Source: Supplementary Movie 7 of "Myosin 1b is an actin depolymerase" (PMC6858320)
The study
The authors use purified proteins in flow chambers and TIRF microscopy to test how the single-headed motor myosin 1b (Myo1b), fixed to glass or bound to a fluid lipid bilayer, affects single actin filaments. No cells are filmed.

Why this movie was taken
It covers the condition with no G-actin (free actin monomers) in the solution, so filaments cannot grow from a monomer pool; the label 'Depol. Fil.' refers to this condition. Left panel: no Myo1b. Right panel: with Myo1b, which in this part of the study is immobilised on the glass. Both have 2 mM ATP. Bright lines are fluorescent actin (rabbit muscle; Alexa594 in the matching assays, the dye is not restated for this movie). Myo1b is not shown. Boxes mark the regions used for kymographs; arrows stay fixed and mark the initial position of one filament in each. The printed clock runs from 0 to 120 s over 13 frames, about 10 s apart. Scale bar 5 µm.

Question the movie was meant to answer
Without free actin monomers, how do the position and length of filaments behave over time, and does Myo1b make any difference?

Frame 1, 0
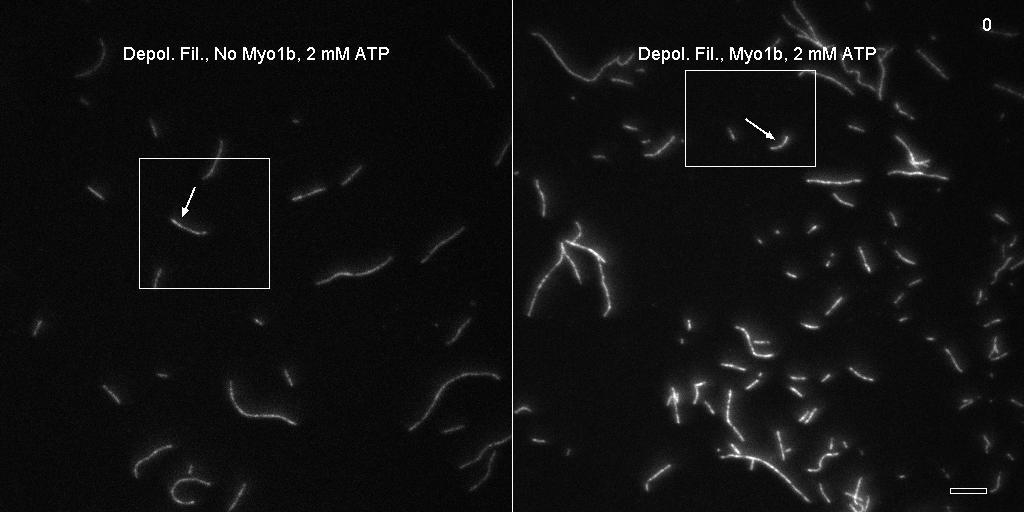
Each bright line is an actin filament, a polar polymer whose subunits hydrolyse ATP as they age. Its length depends on exchange at the two ends: the dynamic barbed end and the slower pointed end. With no G-actin to replace lost subunits, filaments can only hold their length or shorten, and in other work ageing ADP-actin leaves the barbed end at several subunits per second, roughly 1 µm per minute or less.

Myo1b is a single-headed, slow, force-sensitive motor that walks toward the barbed end. Fixed to glass with 2 mM ATP, its heads should pull filaments along with the pointed end leading and the barbed end trailing. The test is whether this pulling only moves filaments or also changes how fast their ends lose subunits. The two must be separated: sliding shifts both ends together, while depolymerisation brings them closer.

At the start, both chambers hold intact filaments, from short fragments to polymers over 10 µm long. The arrowed one is about 5 µm without Myo1b and 3 µm with it. Filaments are denser on the Myo1b surface, probably because the motors capture them, although loading could differ. Some there overlap or bend sharply, but one frame cannot show whether motors cause this. Polarity is also unmarked.

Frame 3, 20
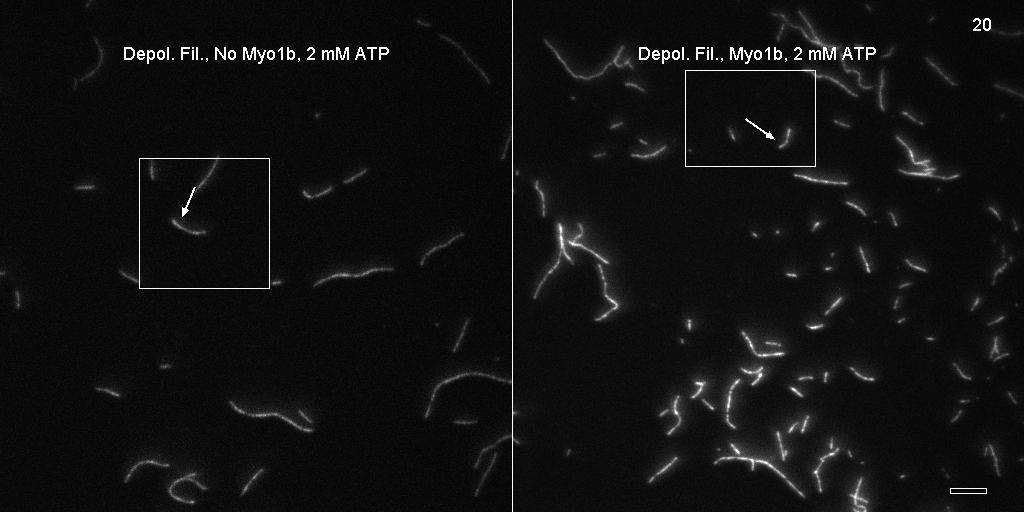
Myo1b is now clearly working as a transport motor. On its surface, filaments slide lengthwise, with front and rear advancing together and the body following its own track. The long filament just below the box shifted by about 1.5 µm with little change in length, and the arrowed one moved roughly 1 µm from its starting position, keeping to about 3 µm. These steps imply roughly 50-100 nm/s. Filaments glide in different directions, as expected if each one's hidden polarity sets its heading.

One filament's leading end turned sharply and lengthened its hook while the rear followed. This supports motor forces as a cause of bends, probably because the free tip fluctuates before other heads capture it.

Without Myo1b, the arrowed filament stays almost in place, while others swivel, flex or drift, probably from thermal motion or flow on loose tethers. Neither chamber shows clear depolymerisation yet: normal subunit loss over 20 s would remove only a few tenths of a micrometre, near the limit of what can be judged here.

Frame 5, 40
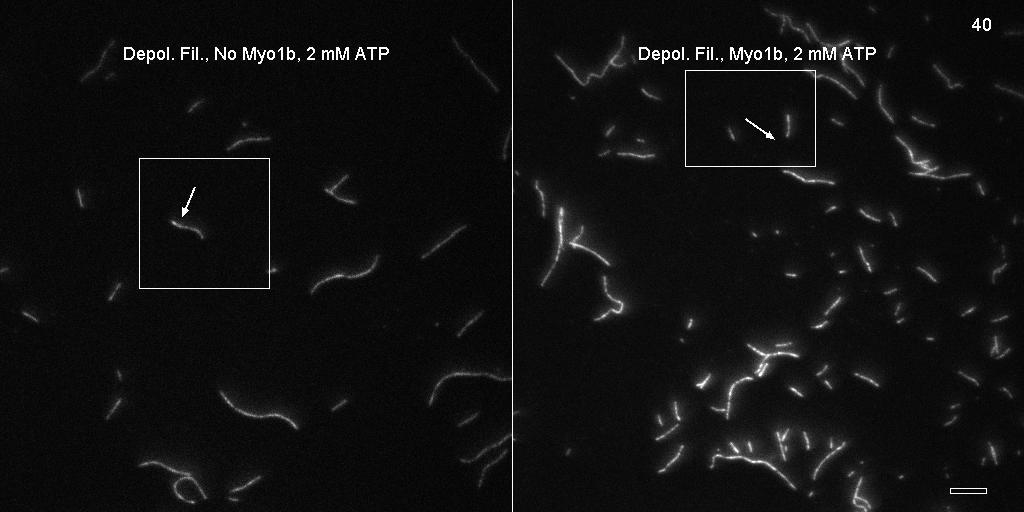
Myo1b keeps transporting filaments without consuming them at a visible rate. The arrowed one has straightened and advanced nearly 2 µm while staying near 3 µm, and the long one below the box slid about 1.5 µm. These give about 70-95 nm/s, somewhat different from filament to filament.

The hooked filament left of centre shows what happens when motors along one filament do not move in step. Its rear advanced about 1.5 µm while its front barely moved, so the sharp corner swelled into a rounded loop. The front is probably held by slow or inactive heads, so pushing from behind buckles the filament, and its contour length stays between 9 and 10 µm. In the lower cluster, a strongly bent filament now appears as two separate pieces, probably broken by motor strain, although two touching filaments pulled apart would look similar.

Without Myo1b, the arrowed filament stays near its mark and its free end flexes, while neighbours swing or drift without following their own axes. Any end loss remains too small to separate from bending.

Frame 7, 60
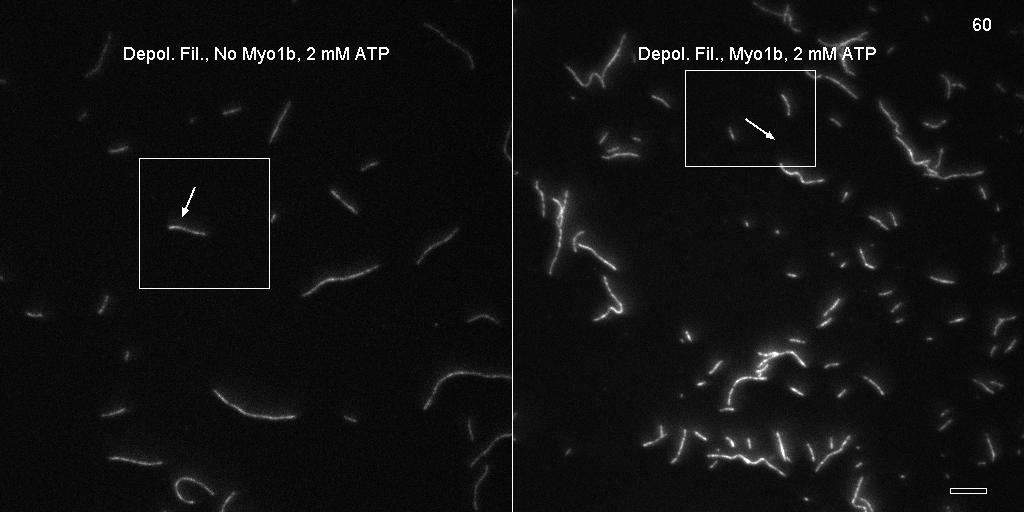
Myo1b keeps pulling, but the load now differs from filament to filament. The arrowed filament advanced about 3 µm, some 2 µm of it in the last 10 s, so its speed is far from constant. It probably escaped some resisting heads. The long filament below the box moved about half as far, as its front turned and its middle kinked. The hooked filament has stopped: both ends stay put and its loop persists, so motor thrust and anchorage are probably balanced.

Higher on that side, a filament folded at a sharp corner now appears as a short curved piece and a longer one. Bending strain could have severed it, but in the chamber without Myo1b, a touching pair simply drifted apart, so separation alone does not prove breakage.

Without Myo1b, the arrowed filament straightens in place while a neighbour swivels steeply. Both arrowed filaments remain near their starting lengths, about 5 µm and 3 µm, arguing against end loss as fast as 1 µm per minute in either one.

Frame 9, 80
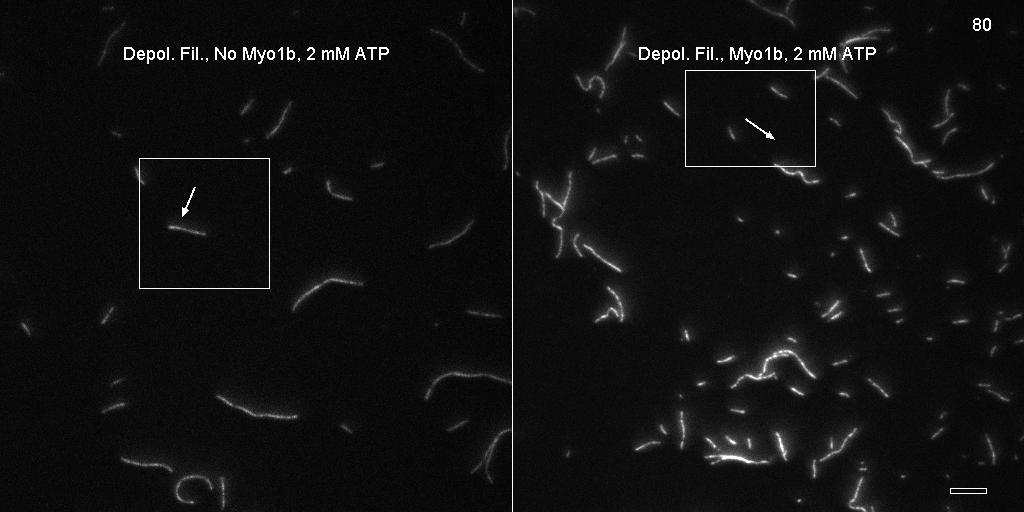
Motor strain has now probably broken a filament. The hooked filament had only paused: its rear advanced again while its front stayed held, the loop was pushed into a tight bend, and by 80 s it is in two pieces. A bent front piece of about 4 µm stays in place, and a nearly straight rear piece of about 5 µm lies beside it with its new leading end pointing past the bend. Together they match the 9-10 µm of the unbroken filament, which favours a snap at the bend over two overlapping filaments pulling apart. Gliding on Myo1b was not seen to sever straight, stabilised filaments in other work (PMC7522023), so tight bending, and actin that may not be stabilised, probably matter here.

The arrowed filament's front advanced about 2 µm on a curving path, but its rear advanced about 2.5 µm, leaving it near 2.6 µm. Loss at the trailing end, the barbed end if Myo1b pulls it, would do this, though fading of that end cannot be excluded. The long filament below the box moved less than 1 µm, so resistance still varies.

In the central cluster, the arch filament slides forward, while the lower arm's trailing end moved inward about 2 µm and the arm became wavy, which suggests compression. A long filament in the lower row appears over 2 µm shorter, but its brighter middle and forked end suggest overlapping filaments, not subunit loss.

Without Myo1b, the arrowed filament holds its place and its roughly 5 µm length; neighbours only bend and drift.

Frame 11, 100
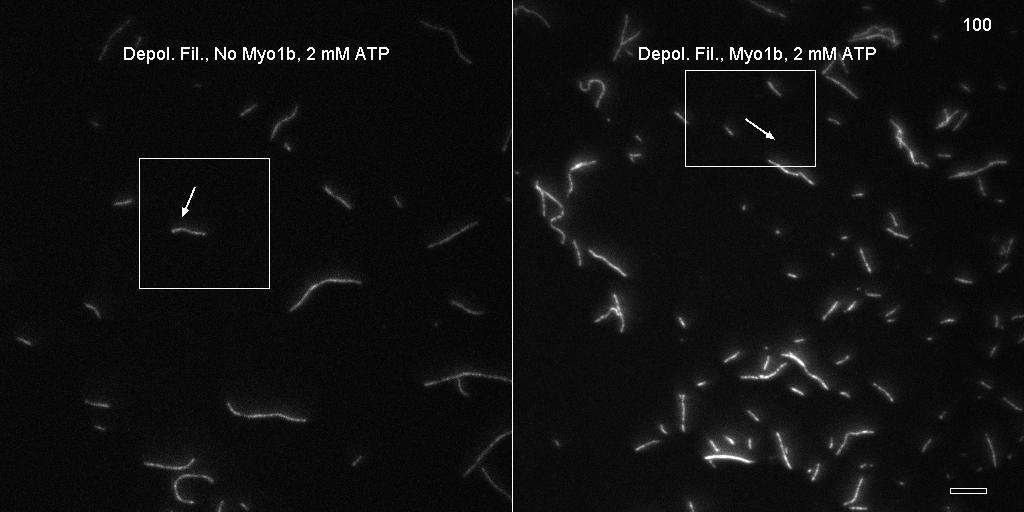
Myo1b now pulls crowded filaments apart as well as along. The hooked filament's rear piece slid forward about 1 µm past the front piece at an unchanged length near 5 µm, while the front piece stayed held. A broken filament would do this: each piece now answers only to the motors beneath it. In the filament below the box, the sharp kink has become a step between two nearly straight parts, so it probably snapped there too, although an end-to-end overlap of two filaments could look the same.

In the central cluster, the arch's right arm slid over 2 µm outward, while its left leg now stands apart as a piece under 2 µm long. Separate short filaments of that size had already gathered at this spot, so the leg probably slipped free and need not be a fragment. The lower arm moved a similar distance and lost its waves, so its compression was relieved.

In the lower row, the overlapping group shortened further, with one end fixed and the other moving inward while the group became brighter. This supports filaments sliding over each other rather than losing subunits.

The arrowed Myo1b filament moved less than 1 µm. The arrowed filaments are now slightly shorter than at the start, about 4.7 µm without Myo1b and 2.5 µm with it. Both changes are only a few tenths of a micrometre, and most isolated filaments in either chamber have not visibly shortened.

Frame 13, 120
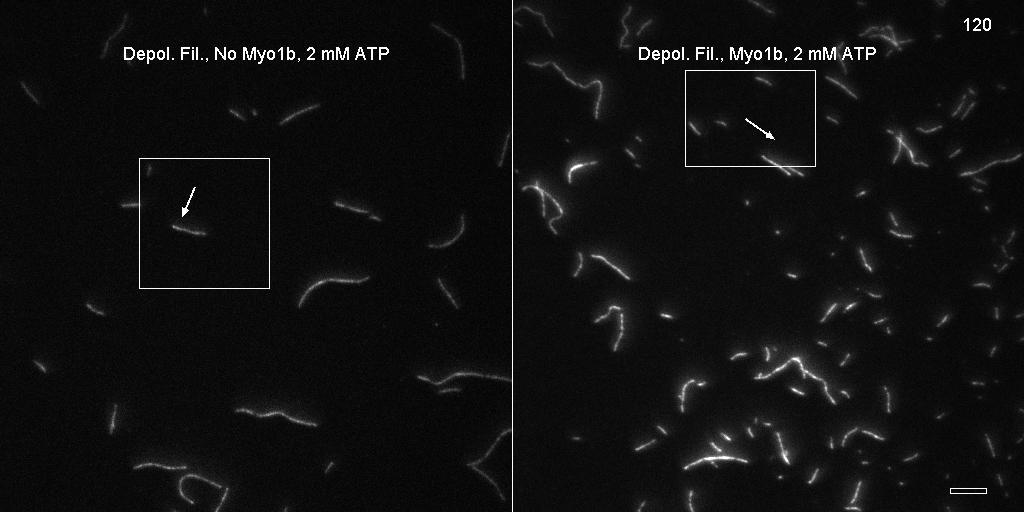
Myo1b keeps hauling filaments and fragments in different directions. The hooked filament's rear piece slid about 2.5 µm on and has left the held front piece, staying near 5 µm. Below the box, the two parts of the kinked filament now run side by side as two parallel strands, the rear one overtaking the end of the front one, as free pieces would. A third filament left of the central cluster moved about 2.5 µm, its leading part bending and its rear following.

The bright overlapping group in the lower row lengthened again by about 2 µm and dimmed toward its ends. Without G-actin it should not have grown, so this supports filaments sliding over each other. In the central cluster, the lower arm's free front has run under the arch while the arch's right arm moved on by a similar distance, so these are two filaments following crossing tracks. Higher up, a curled filament now seems much longer, but at 110 s the new part was a separate strand with a gap behind the curl's rear end. Another filament probably landed in line with it.

Without Myo1b, the arrowed filament stays anchored at about 4.7 µm. The Myo1b one has turned and moved on by about 2 µm, and is about 2.4 µm long. That hints at end loss during transport, but most isolated filaments on Myo1b kept their length within about 0.1 µm per minute, so this pair alone does not show faster loss.

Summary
Myo1b fixed to glass uses ATP to pull actin filaments lengthwise, while subunit exchange at filament ends sets their length. Without G-actin, that length can only hold or fall. At 0 s both chambers held intact filaments. By 20 s the Myo1b filaments were gliding in different directions, as expected from hidden differences in polarity. The arrowed one had travelled about 10 µm along a curved path by 120 s, averaging roughly 80 nm/s but unevenly. Uneven pulling also bent filaments, and probably broke some: a hooked one swelled into a loop by 40 s and snapped between 70 and 80 s, after which its rear piece glided away from its held front. The filament below the box parted at its kink by 100 s and its two parts slid side by side by 120 s. Between 100 and 120 s a bright group in the lower row lengthened, which without monomers means filaments slid over one another. Without Myo1b, the arrowed filament stayed at its mark and neighbours only swivelled, flexed or drifted. The arrowed filaments kept their lengths until about 60 s with Myo1b and 90 s without it, then became slightly shorter.

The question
The movie answers this partly. For position, Myo1b clearly makes a difference: filaments follow their own axes over many micrometres, while the arrowed filament without Myo1b stays put. For length, the arrowed filament went from 5.1 to 4.7 µm without Myo1b and from 3.1 to 2.4 µm with it. Taken literally, that is about 1.2 versus 2.2 subunits per second. But this pair is not typical. Of the isolated filaments that could be followed, 7 without and 19 with Myo1b, the median change was near zero in both, mostly within 0.1 µm per minute. On Myo1b a few long-travelled filaments lost 0.4-1 µm, while others that went as far lost nothing. So this movie alone does not resolve a difference in end loss. Later work from the same group says single filaments depolymerise when they slide on Myo1b (PMC7522023), and contact with a surface may slow loss in such assays (PMC3181223). Kymographs of many filaments over longer times are needed. Breaking shortens filaments too and must be separated from end loss.

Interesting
1. Transport starts and stops. A short filament inside the Myo1b box barely moved for 60 s, shifted slightly by 100 s, then advanced about 1.5 µm by 120 s. Inactive or strongly bound heads may have held it. The pause is clear, the cause a guess. Varying motor density, or removing inactive heads beforehand, would test it.

2. Motors can buckle a filament until it breaks. The hooked filament's front was held while its rear was driven into a loop; the two later pieces, 4 and 5 µm, add up to about its earlier length. I am fairly sure of this break, less so of the one below the box, since an overlap could look alike. Straight stabilised filaments were not seen to sever on Myo1b (PMC7522023). Sparse filaments with polarity marks, with and without phalloidin and filmed faster, would test whether ageing, unstabilised actin breaks more easily.

3. Filaments slide while overlapped. The lower-row group shortened and brightened with little change in its total fluorescence, then lengthened. Motors probably pull its members differently while a crowding agent, if present, holds them together. Sliding is fairly certain, the attraction speculative. Two-colour filaments, with and without crowder, would test it.

